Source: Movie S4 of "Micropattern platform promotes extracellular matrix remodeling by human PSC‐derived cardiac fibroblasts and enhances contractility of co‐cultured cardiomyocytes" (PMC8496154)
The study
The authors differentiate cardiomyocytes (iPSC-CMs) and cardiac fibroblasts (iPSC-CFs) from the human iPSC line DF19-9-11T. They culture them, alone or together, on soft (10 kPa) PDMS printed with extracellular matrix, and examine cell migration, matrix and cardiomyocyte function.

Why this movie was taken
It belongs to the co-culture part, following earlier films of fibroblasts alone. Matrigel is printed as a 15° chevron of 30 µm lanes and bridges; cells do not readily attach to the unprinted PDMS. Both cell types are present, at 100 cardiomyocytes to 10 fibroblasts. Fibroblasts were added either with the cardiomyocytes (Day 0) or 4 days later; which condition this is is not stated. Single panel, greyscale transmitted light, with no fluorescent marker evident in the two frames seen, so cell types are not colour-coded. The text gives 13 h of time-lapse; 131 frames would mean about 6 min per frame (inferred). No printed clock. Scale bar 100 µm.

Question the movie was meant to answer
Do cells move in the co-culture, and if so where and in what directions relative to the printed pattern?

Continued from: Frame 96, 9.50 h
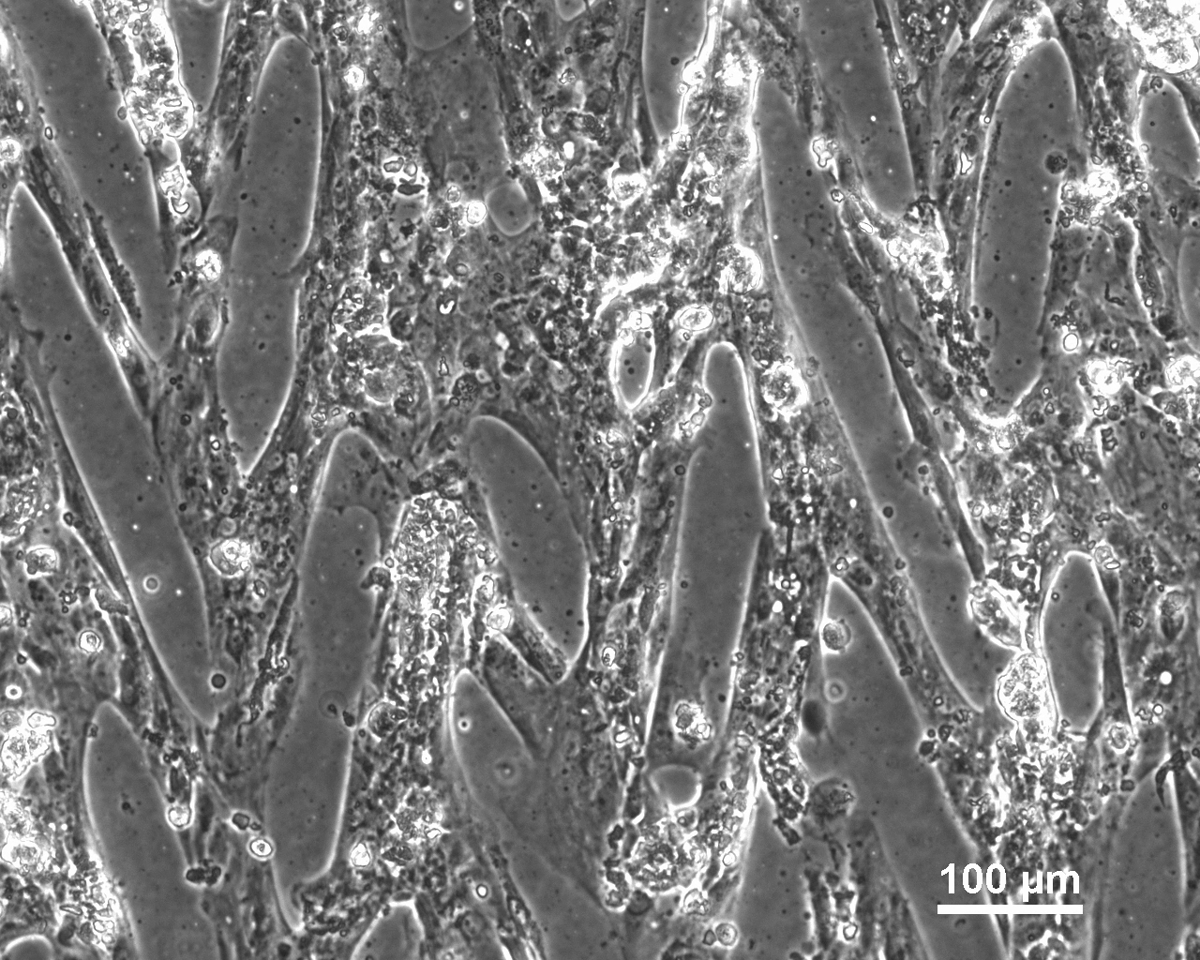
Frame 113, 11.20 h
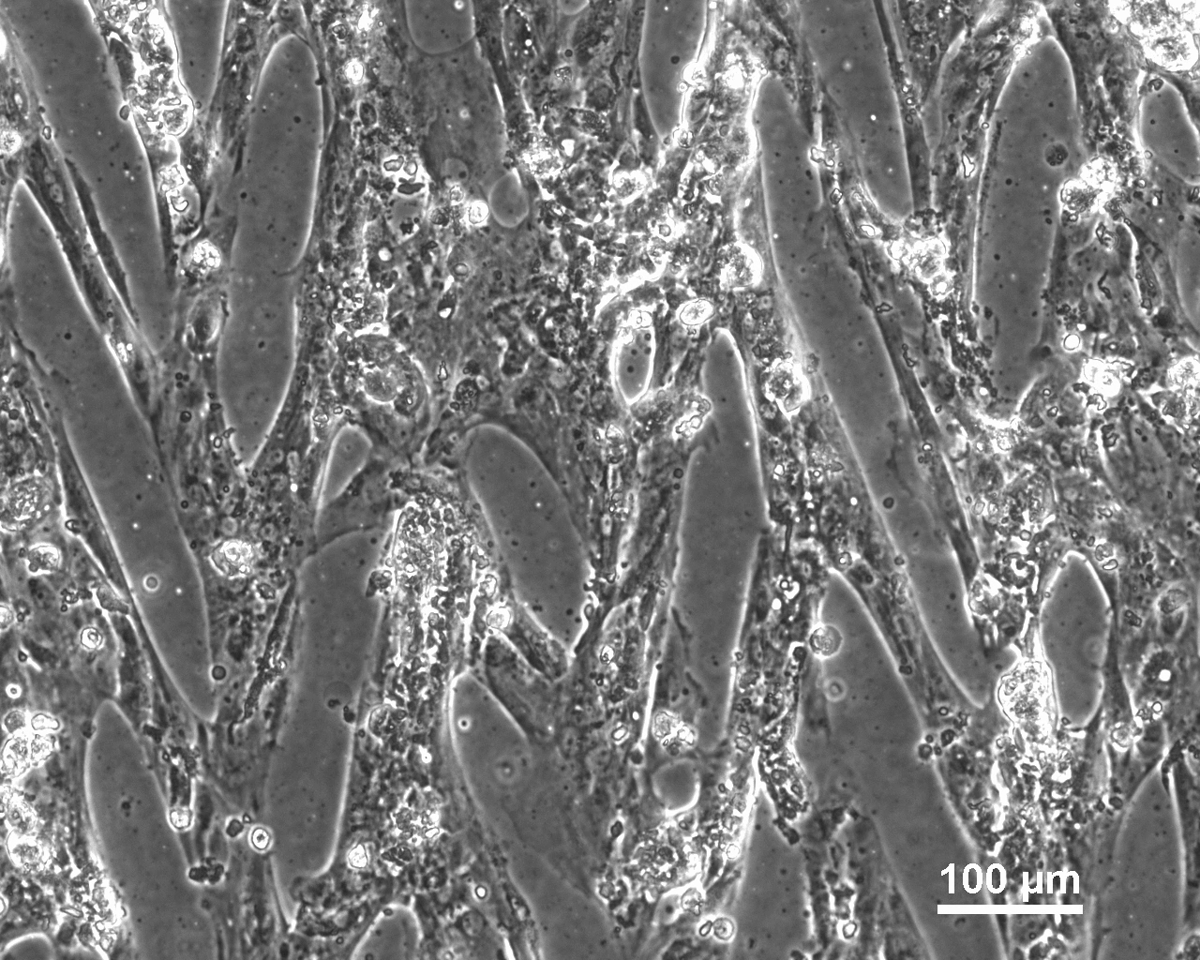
Left of centre, cells turn a sheet into a bridge while the right-of-centre bridge stalls. On the curved island, the sheet that covered the tip drew away from the left lane there: a lens-shaped opening appeared by about 10.60 h and had become a separate small oval by 10.90 h. The lower edge, crossing the island throughout, moved down and thickened into a granular band. Gaining at one margin while yielding at the other fits a cell shifting its body across the gap, probably anchored on both lanes.

On the long island, the cell between the two dark spindles kept a ruffled sheet over the same stretch of PDMS from about 9.60 to 11.20 h, longer than its earlier fans, suggesting firmer grip. The dark, thick part near the bright body is the lower spindle, so it is no evidence of long travel by one cell.

Right of centre, the bridge gained little further ground and the opening below stayed near 30 µm. Processes from the left flank narrowed the island above. The dark cell by the lower island spread flat, and another above it extended a pointed end along the flank. The lanes contracted and relaxed repeatedly, as at 10.00, 10.70 and 10.90 h. Most mounds and the chevron persist.

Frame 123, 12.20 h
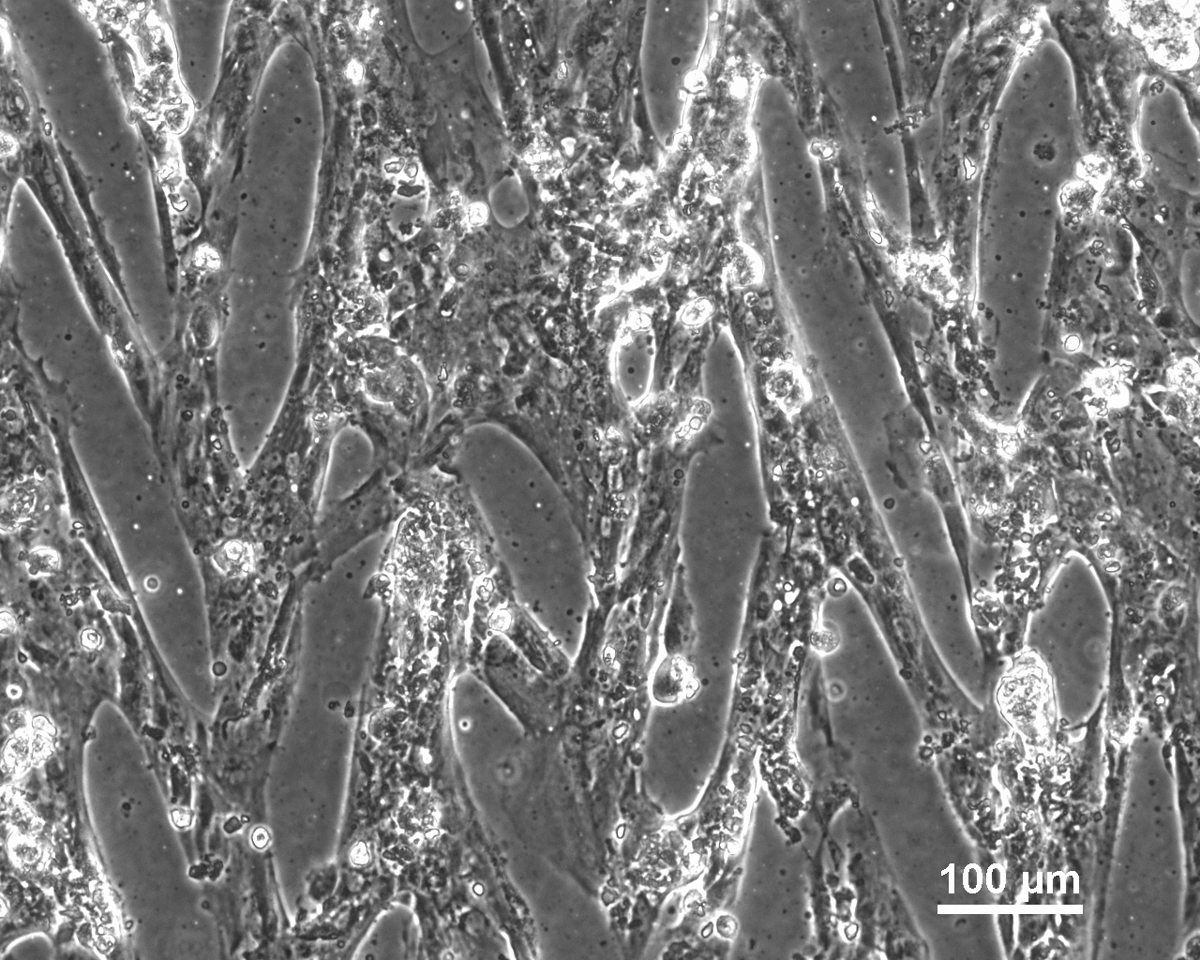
The right-of-centre bridge has failed, so what looked like a pause was the last stage before its anchorage gave way. Between 11.70 and 11.90 h the island above merged with the small opening below, whose far margin scarcely moved. The bright bodies gathered on the left flank and then rose about 30 µm up it, mostly after 12.00 h. Beneath them, a cell in the remnant pulled in and was rounding up, with a bright halo, by 12.10–12.20 h, while a dark spindle stayed spread on the lane above. Abrupt release then rounding fits a tensed cell losing its right-hand adhesion and contracting; it could instead be loosening its grip to enter mitosis, as adherent cells do [PMC10104879]. The bodies are probably carried passively.

The lanes are caught contracted at 11.80 h, as the release becomes visible, but the opening stays merged after they relax, so it is not a beat.

By contrast, cells reinforced the curved island's bridge left of centre, now a thicker oblique band.

On the long island's right flank, two dark spindles lie end to end along the lane, with the ruffled sheet still fanning over the PDMS between them. Most mounds and the chevron persist.

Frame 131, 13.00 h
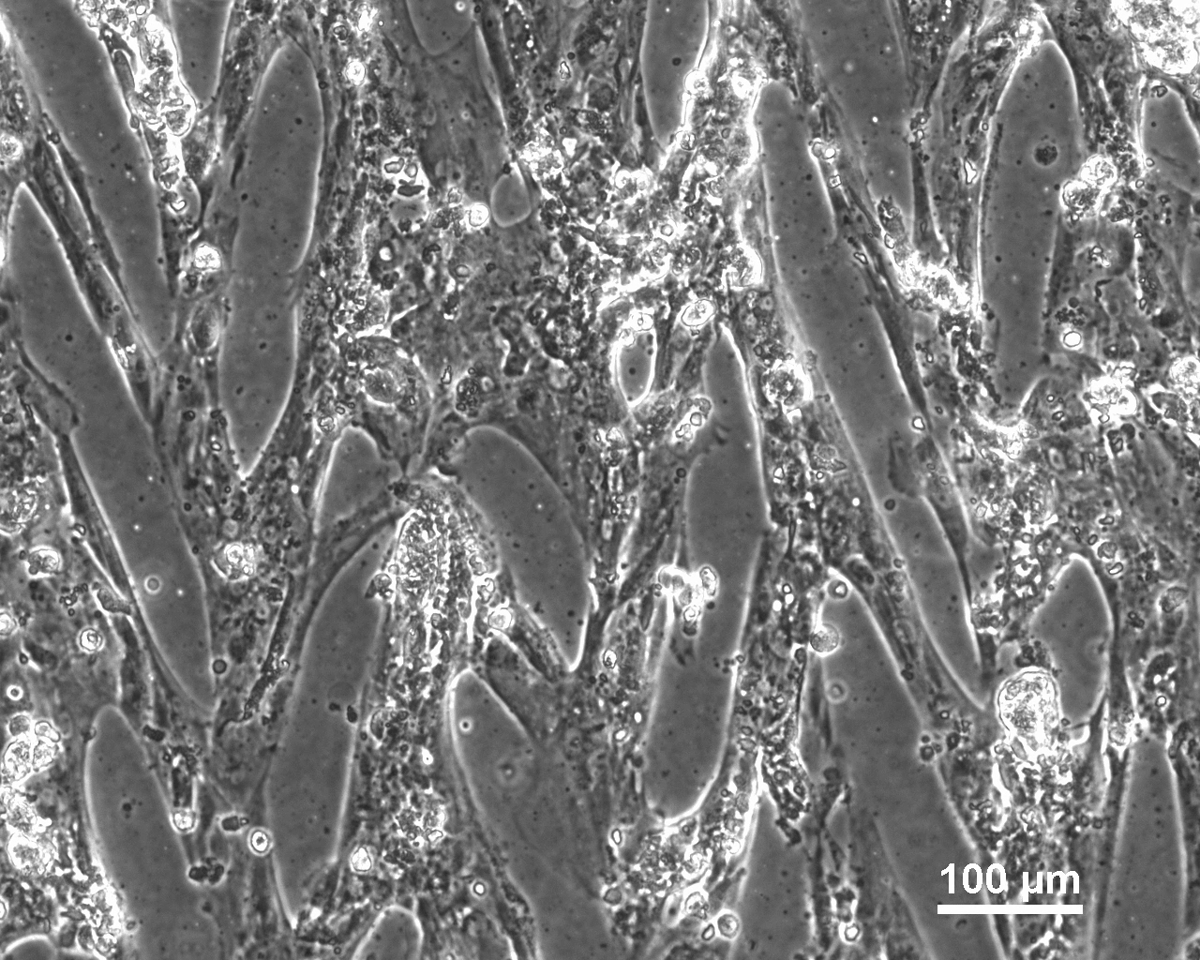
A cell in the remnant of the failed right-of-centre bridge appears to divide. It became a smooth, spherical body by 12.30–12.50 h, a bright cleft crossed it at 12.60 h, and two rounded halves lay side by side at 12.70 h. Rounding, furrow and paired halves within about half an hour fit mitosis and cytokinesis. The halves look lobed afterwards and have not respread, so blebbing or death remains possible. Neither lineage can be excluded: neonatal rodent cardiomyocytes on compliant matrix also round up and divide [PMC4558647]. Meanwhile the cell and its attached bright bodies climbed the left flank by roughly 60 µm, fastest before 12.50 h, as if drawn toward a surviving anchor.

On the curved island left of centre, the bridging band is now compacting. It narrowed into an oblique strap arching over the lower opening's upper shoulder, while the small oval above widened, most clearly by 13.00 h. Both ends still hold, so tension has reshaped this bridge without breaking it.

The ruffled sheet on the long island changed outline but stayed put. Most mounds and the chevron persist. Slow movement over 13 h was mainly at island borders, along lanes or across narrow gaps, often reversing, in lanes that kept beating; without markers, which cell type drives it remains unresolved.

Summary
The co-culture behaves as a beating, tensed cell network held on printed Matrigel, with slow remodelling concentrated where cells reach over poorly adhesive PDMS. In about 18 of 131 frames the lanes are caught contracted: cells across the field shift by up to about 7 µm, mostly along the lanes, in the same pattern each time, and then return. This fits electrically coupled cardiomyocytes. Most bright mounds stay anchored, and the chevron persists for 13 h.

At the borders, spreading and contraction compete. Between 1.9 and 2.0 h an upper-left bridge lost its right-hand lane and two islands merged. On the central curved island, a strand tightened into a cable from about 3.4 h and failed by 4.6 h. Right of centre, cells built a bridge by 1.5 h that repeatedly broadened and shrank, moved down the lane mostly after 6.8 h, stalled, and failed at 11.7–11.9 h. A cell in its remnant then rounded up and appeared to divide at 12.6–12.7 h. On the long island, a sheet spanned the lower third from about 5.2 h and collapsed at 7.9–8.1 h. Left of centre, a later bridge, though compacted, still held at 13.0 h. Actomyosin tension against uneven adhesion explains this best, but neither was measured.

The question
Partly answered. Some cells do move, mainly at island borders. They shift along the lanes, roughly parallel to the chevron arms, and extend across gaps between lanes. Movement goes both ways and often reverses, so I saw no shared direction. The slender cell's travel (3.8 h) and the right-of-centre bridge (7.7, 8.2 and 13.0 h) show lane-parallel displacement; the bridges at 2.2, 5.5 and 13.0 h show crossing. The contractions are also lane-parallel, but they reverse within a frame and are not migration. Cells within the dense lanes overlap too much to track, so their apparent stillness between beats is uncertain. Without markers, the film cannot say whether fibroblasts, cardiomyocytes or both migrate.

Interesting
First, bridges usually form slowly but can fail within one or a few frames. Tension may build until an adhesion slips, and beating lanes may add a cyclic load. I am fairly confident of the pattern, less of the mechanism. Laser-cutting bridges, low-dose blebbistatin and faster imaging with a vinculin reporter would test it.

Second, cells sometimes span supposedly non-adhesive PDMS for hours: the long island's lower third (about 5.2–7.9 h), a ruffled sheet higher up (about 9.6–13.0 h), and the left-of-centre bridge. They may deposit fibronectin or collagen there, or simply hang between lanes. The spanning is clear; the cause is a guess. Matrix staining after the movie, confocal side views and blocking fibronectin assembly would separate these.

Third, a cell right of centre let go, rounded and apparently divided within an hour. Cells loosen their matrix adhesions on entering mitosis [PMC10104879], so division might itself have broken this bridge. I am moderately sure of the division, not of the cause. A histone reporter with troponin and fibroblast lineage reporters would show whether it divides and which cell it is.

